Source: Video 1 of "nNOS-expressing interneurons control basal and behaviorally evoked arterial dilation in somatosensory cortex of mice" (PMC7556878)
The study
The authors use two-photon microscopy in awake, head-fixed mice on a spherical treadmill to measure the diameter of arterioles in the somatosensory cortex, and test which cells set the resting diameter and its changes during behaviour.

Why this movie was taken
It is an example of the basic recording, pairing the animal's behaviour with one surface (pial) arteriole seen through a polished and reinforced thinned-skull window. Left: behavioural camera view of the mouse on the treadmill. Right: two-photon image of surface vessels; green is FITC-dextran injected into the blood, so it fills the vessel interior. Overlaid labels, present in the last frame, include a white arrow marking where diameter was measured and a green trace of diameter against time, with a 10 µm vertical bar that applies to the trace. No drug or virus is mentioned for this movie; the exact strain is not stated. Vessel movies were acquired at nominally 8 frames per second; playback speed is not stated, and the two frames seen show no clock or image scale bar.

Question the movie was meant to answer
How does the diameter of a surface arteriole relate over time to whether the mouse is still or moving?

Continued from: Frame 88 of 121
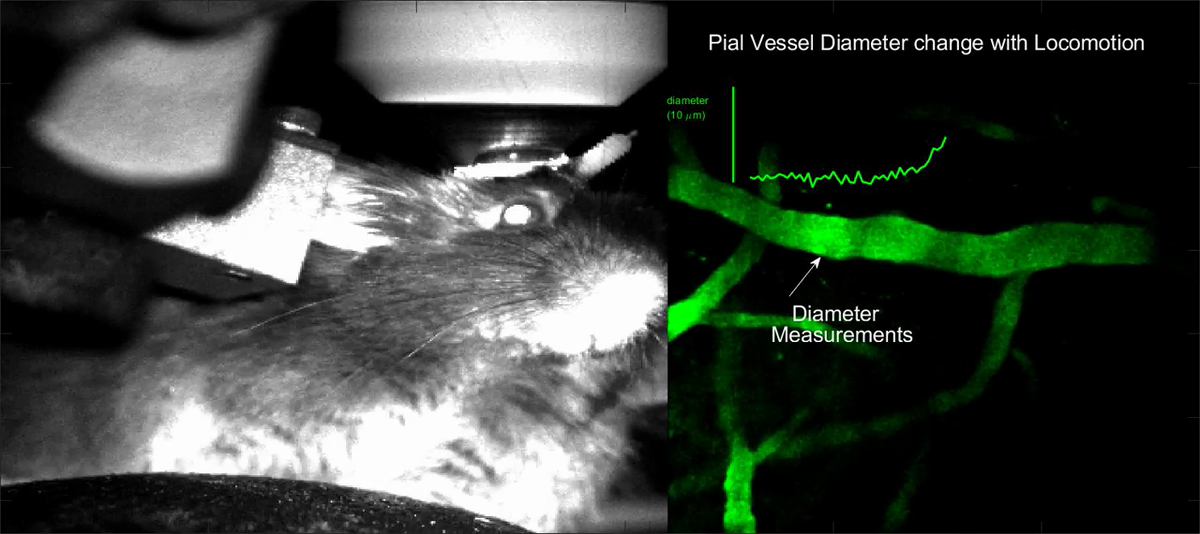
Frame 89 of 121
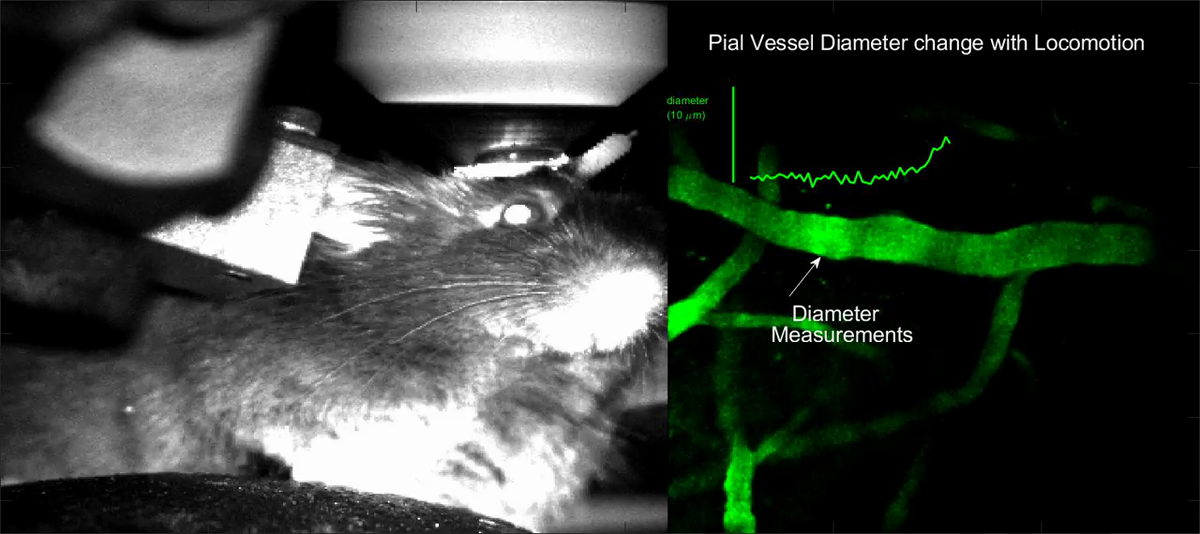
The arteriole stays dilated, its reading slipping by only about a quarter of a micrometre to just under 4 µm above rest. That is within the earlier jitter, and the lumen does not narrow: it stays about 21% wider than rest beneath the arrow and still widens slightly in most of the trunk. If resistance follows the inverse fourth power of radius, this segment now resists flow by about half as much as at rest.

The mouse makes its largest body movement so far. The bright fur of the chest and forelimb region swings forward, a dark gap opens behind it above the ball, and the flank changes shape, while the whiskers fan out from the muzzle. The treadmill stops moving rearward and rolls back slightly, so this is probably the forelimb swinging forward between steps rather than a push against the ball.

Most of the dilation came before this forelimb swing, but it overlapped with the walking of the preceding samples. Sensory feedback and arousal from this movement could add vasodilator drive, but probably only after several more samples.

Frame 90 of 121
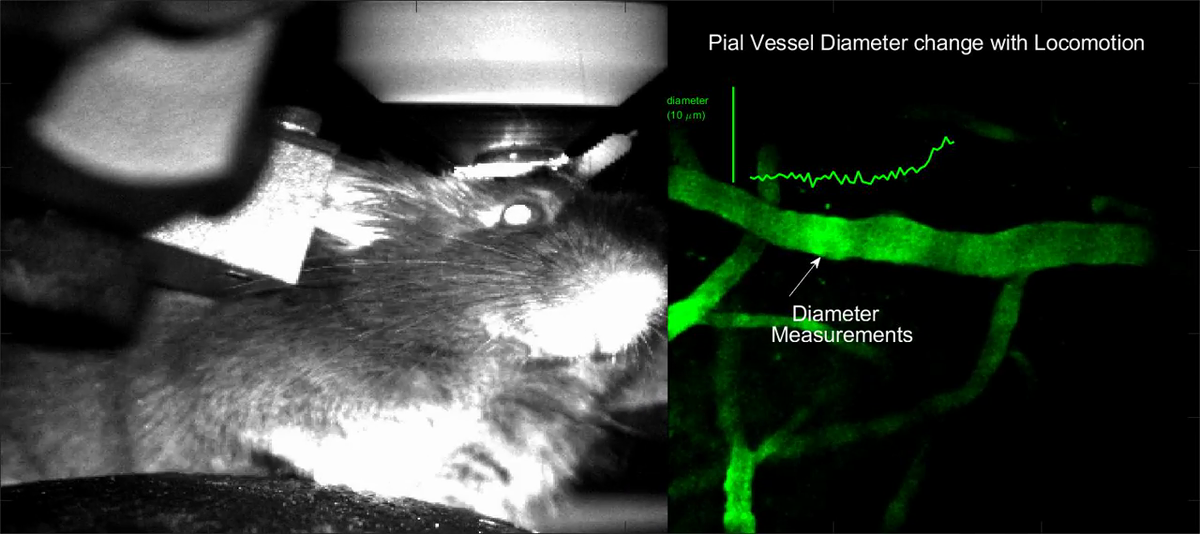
The arteriole holds its dilation, with its diameter level just under 4 µm above rest and its lumen still about 21% wider beneath the arrow. The small slip in the last sample did not continue, so the smooth muscle shows no sign of regaining tone there. The trace has now stayed near this level for three samples, which could be the start of a plateau or another pause like the earlier one.

The mouse pauses between steps. The treadmill is nearly stationary, the forelimb fur stays forward, and the dark gap behind it remains open though flatter, so the limb is probably still held forward or newly placed on the ball. The flank and chest fur still change shape, and the whiskers, which had curved down along the cheek, now lie straighter and higher, so whisking continues. The pupil remains about twice its resting area.

The diameter does not fall with this pause in stepping. That is expected if smooth muscle integrates vasodilator signals over a second or so, and if arousal, as the pupil suggests, stays high between steps.

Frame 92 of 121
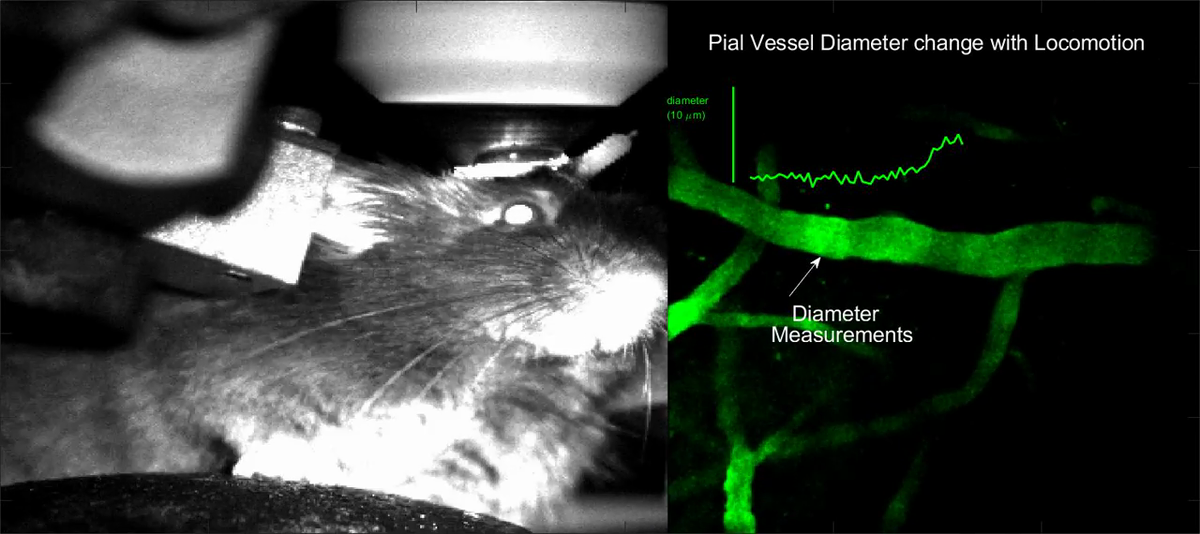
The arteriole reaches its widest reading so far and then slips back: its diameter rises to nearly 4.5 µm above rest, then falls to a little under 4 µm. The fall alone is within the earlier jitter, but the lumen beneath the arrow also narrows, from about 21% to 18% wider than rest, and most of the trunk narrows slightly. The smooth muscle may therefore be starting to regain tone, although one sample cannot settle it.

The mouse takes another step. The forelimb first stays forward with the ball almost still; then the bright chest and forelimb fur moves rearward while the treadmill surface turns rearward with it, as expected when a limb pushes back against the ball. The whiskers first lift off the cheek and then swing downward and forward in a wide fan, some hanging in front of the muzzle, so whisking accompanies the step. The pupil is at about its largest, slightly more than twice its resting area.

Limb and whisker input and arousal are all still present, so a fading drive is not obvious from behaviour. The turn could instead reflect the earlier pause between steps, reaching the muscle after a delay.

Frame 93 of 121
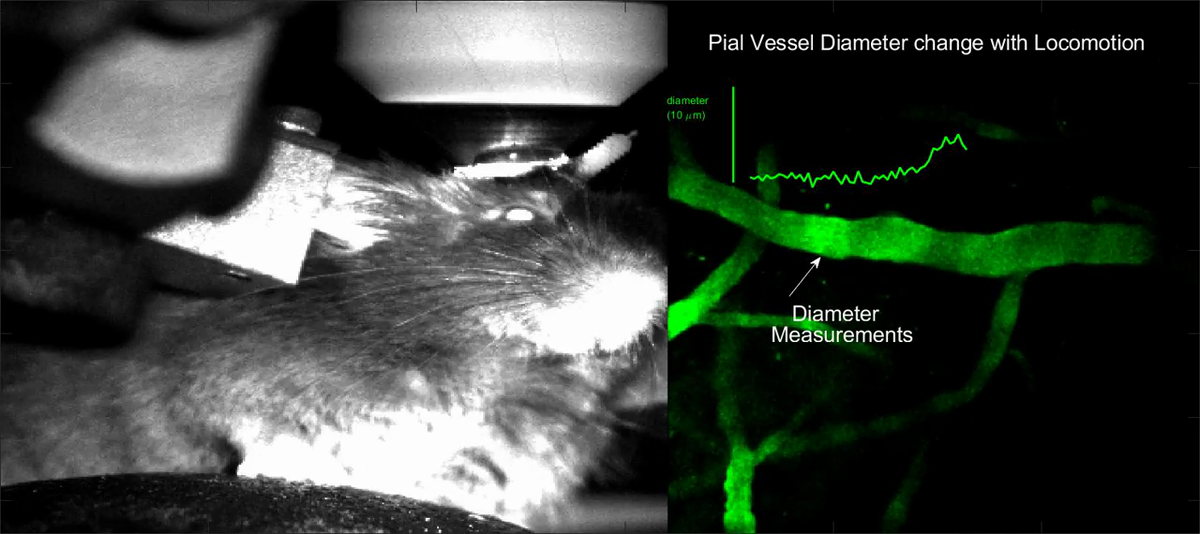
The arteriole is probably beginning to constrict. Its reading falls for a second sample, to roughly 3 µm above rest, and the lumen narrows at the same time: beneath the arrow it is now about 16% wider than rest, down from 21% two samples ago, and it narrows by a few per cent along the rest of the trunk too. Agreement between several stretches favours smooth muscle regaining tone over measurement error, although two samples are few and the vessel remains clearly dilated.

The mouse makes a coordinated facial movement: the lids close partly over the eye, so the bright pupil flattens but keeps its width, while the whiskers that hung in a wide downward fan sweep back and up to lie along the cheek. The shoulder and chest fur also shift, and the treadmill rolls forward slightly instead of continuing rearward, so the step has ended.

The blink hides pupil size, so arousal cannot be read in this sample. The narrowing begins almost as stepping ends, which is too soon for stopping to have caused it through neural signals. The short pause between steps, or drive that had already peaked, is a likelier reason.

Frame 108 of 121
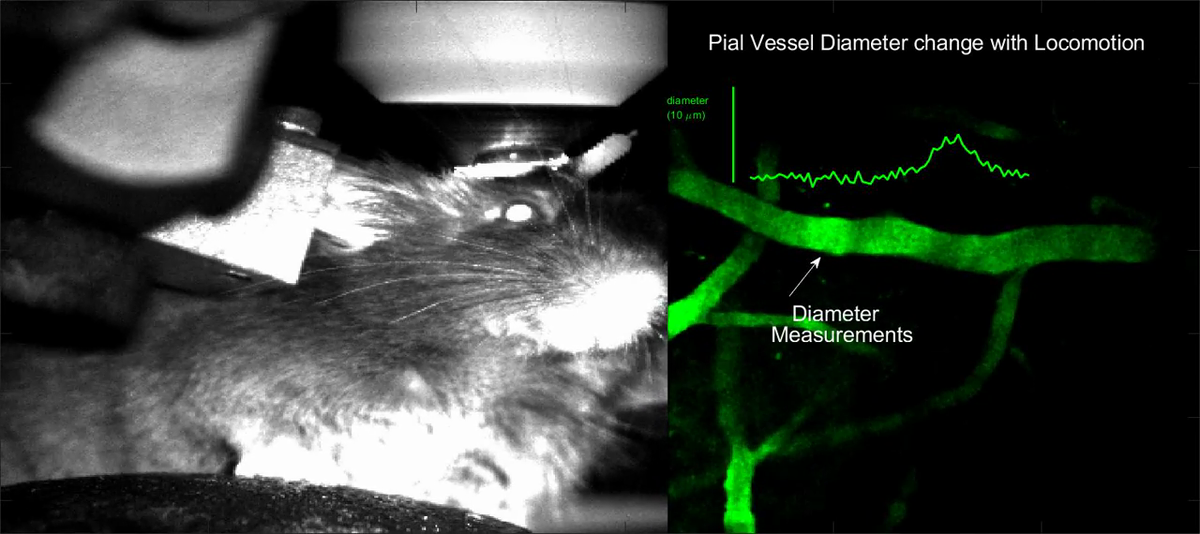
The arteriole has constricted back almost to its resting calibre. The diameter trace drops from about 3 to 1.5 µm above rest within the first four samples, then tapers with small rebounds to about a quarter of a micrometre above rest. The lumen narrows with it along the whole trunk, from about 16% to 2 or 3% wider than rest beneath the arrow. The end of the trunk beyond the side branch narrows later than the measured site.

The mouse has stopped walking: the treadmill is stationary from the first sample onward, the trunk and limbs hold their posture, and whisker movement dies away after a few samples. The eye reopens at once and shows a pupil still about twice its resting area, shrinking only slowly to about 1.7 times.

The arteriole thus returns to rest within about two seconds of its peak, if each frame is one scan, while pupil-linked arousal is still raised. Diameter is following the recent movement more closely than arousal alone. As movement-linked vasodilator signals fade, smooth muscle calcium probably rises and restores tone; noradrenaline could hasten this, but the trace cannot separate constrictor drive from lost dilator drive. No clear undershoot has appeared.

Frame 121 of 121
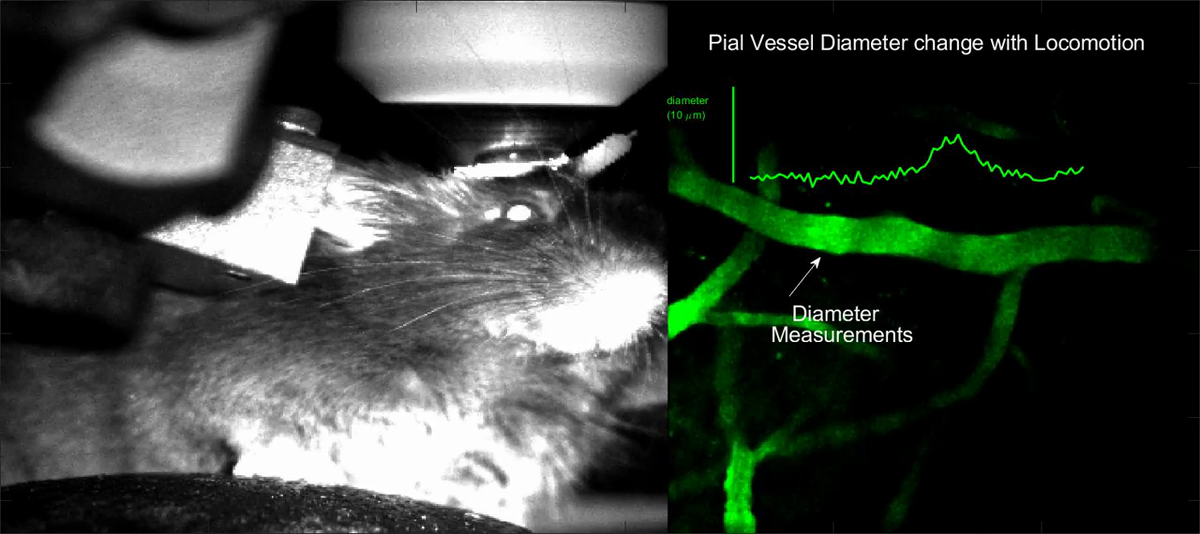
The arteriole has regained its resting tone and then begins a small, local upward drift while the mouse stays quiet. Its diameter first settles about 0.3 µm below the earlier baseline, within the jitter, so there is no clear undershoot. Over roughly the last seven samples the trace steps up, pauses and ends a little under 1 µm above rest. The lumen beneath the arrow widens with it by about 8% and the next stretch by about 6%, while the rest of the trunk stays within about 3% of rest. The drift is therefore probably a real, local relaxation of smooth muscle.

The trunk, forelimb and ball hold their positions and the whiskers shift only slightly, so locomotion cannot explain it. The pupil keeps shrinking, so a fresh rise in arousal is also unlikely. Slow spontaneous vasomotion is the better candidate, and the creep before walking looked similar in size and place.

Across the recording, the arteriole dilated by about a fifth around one brief bout of walking and returned to rest within about two seconds of its peak. This links its diameter to behaviour, but a single bout cannot separate local neural signals from arousal or identify which cells set the resting tone.

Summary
Smooth muscle holds a pial arteriole partly constricted at rest. When it relaxes, the lumen widens, resistance falls and more blood can reach the cortex below. Frames 1–41 hold one image while labels appear. After that the trace advances one sample per frame, or roughly 10 s if each is a scan at 8 per second.

The arteriole stayed near its resting calibre while the mouse was still (42–56) and through a short twitch at frames 57–59 with a passing enlargement of the pupil (the bright disc in the eye, most likely). Its diameter crept up by less than 1 µm from about frame 77, while the mouse was still. Movement began at frame 81, and the ball turned fastest at 86–88, paused, and turned once more at 92. The diameter rose steeply from frame 84 and peaked nearly 4.5 µm above rest at frame 91, about 1.2 s after movement began. The lumen itself widened by about a fifth at the measured site, enough to roughly halve the resistance of this segment, and by about 12 to 33% elsewhere along the trunk. Walking stopped by frame 94, and the arteriole was almost back to rest by frame 108, about two seconds after its peak, with no clear undershoot. It ended with a small local upward drift. Vasodilator signals probably relaxed the muscle and then faded, but the movie labels only plasma, so the cells responsible remain unseen.

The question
The movie answers this for one bout. The arteriole stays near a steady diameter during stillness (42–76), dilates around one brief bout of walking (81–93), and returns to rest as the mouse stands quietly (94–114). Diameter follows the bout over a second or so rather than each step: it held just under 4 µm while the ball paused at frames 89–90. The lumen edges confirm the trace, since separate stretches of the trunk widen and narrow together while the wide neighbouring vessel at the edge of the field does not change, which argues against brain motion. The vessel images share signal across about five neighbouring frames, so exact onsets are blurred. A second recording in the same study behaves alike: brief limb and whisker movements leave its arteriole near rest, and running dilates it to a peak about a second after it starts. Two bouts still cannot establish the usual lag or size, and there is no treadmill velocity trace.

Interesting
1. The arteriole crept up by less than 1 µm before any movement, at and beside the measured site, with no enlargement of the pupil (frames 77–80). Slow vasomotion could have coincided, or neural activity could have built up before movement. Confidence is low to moderate, since the rise is close to the jitter. Aligning diameter and neural recordings to movement onset across many bouts would test this.

2. Dilation ran along the whole visible trunk and into the start of the side branch (about 14% wider), but reached half its height about two to three frames later at the far end than at the measured site. It may be conducted along the wall, perhaps through endothelium; in other work in awake mice, dilation travels along pial arteries at about 1 mm per second (PMC7481125). Confidence is moderate for the shared dilation and low for the delay. Faster scans with flow direction known would test it.

3. The pupil roughly doubled in area during the bout, yet was still about 1.7 times its resting area when the arteriole was back near rest (frame 108), and it enlarged after the twitch with almost no dilation. Pupil-linked arousal alone therefore does not set the diameter here. In other work, widespread cortical blood signals correlate with pupil size (PMC4922613). Confidence is moderate, as the eye is small and overexposed. Comparing pupil changes with and without movement would test it.

4. The diameter drifted up by a little under 1 µm at the end, only at and beside the measured site, while the body was quiet and the pupil was shrinking. Local vasomotion is the likeliest reason. Confidence is low. Longer recordings of quiet rest would show whether such drifts recur near 0.1 Hz.

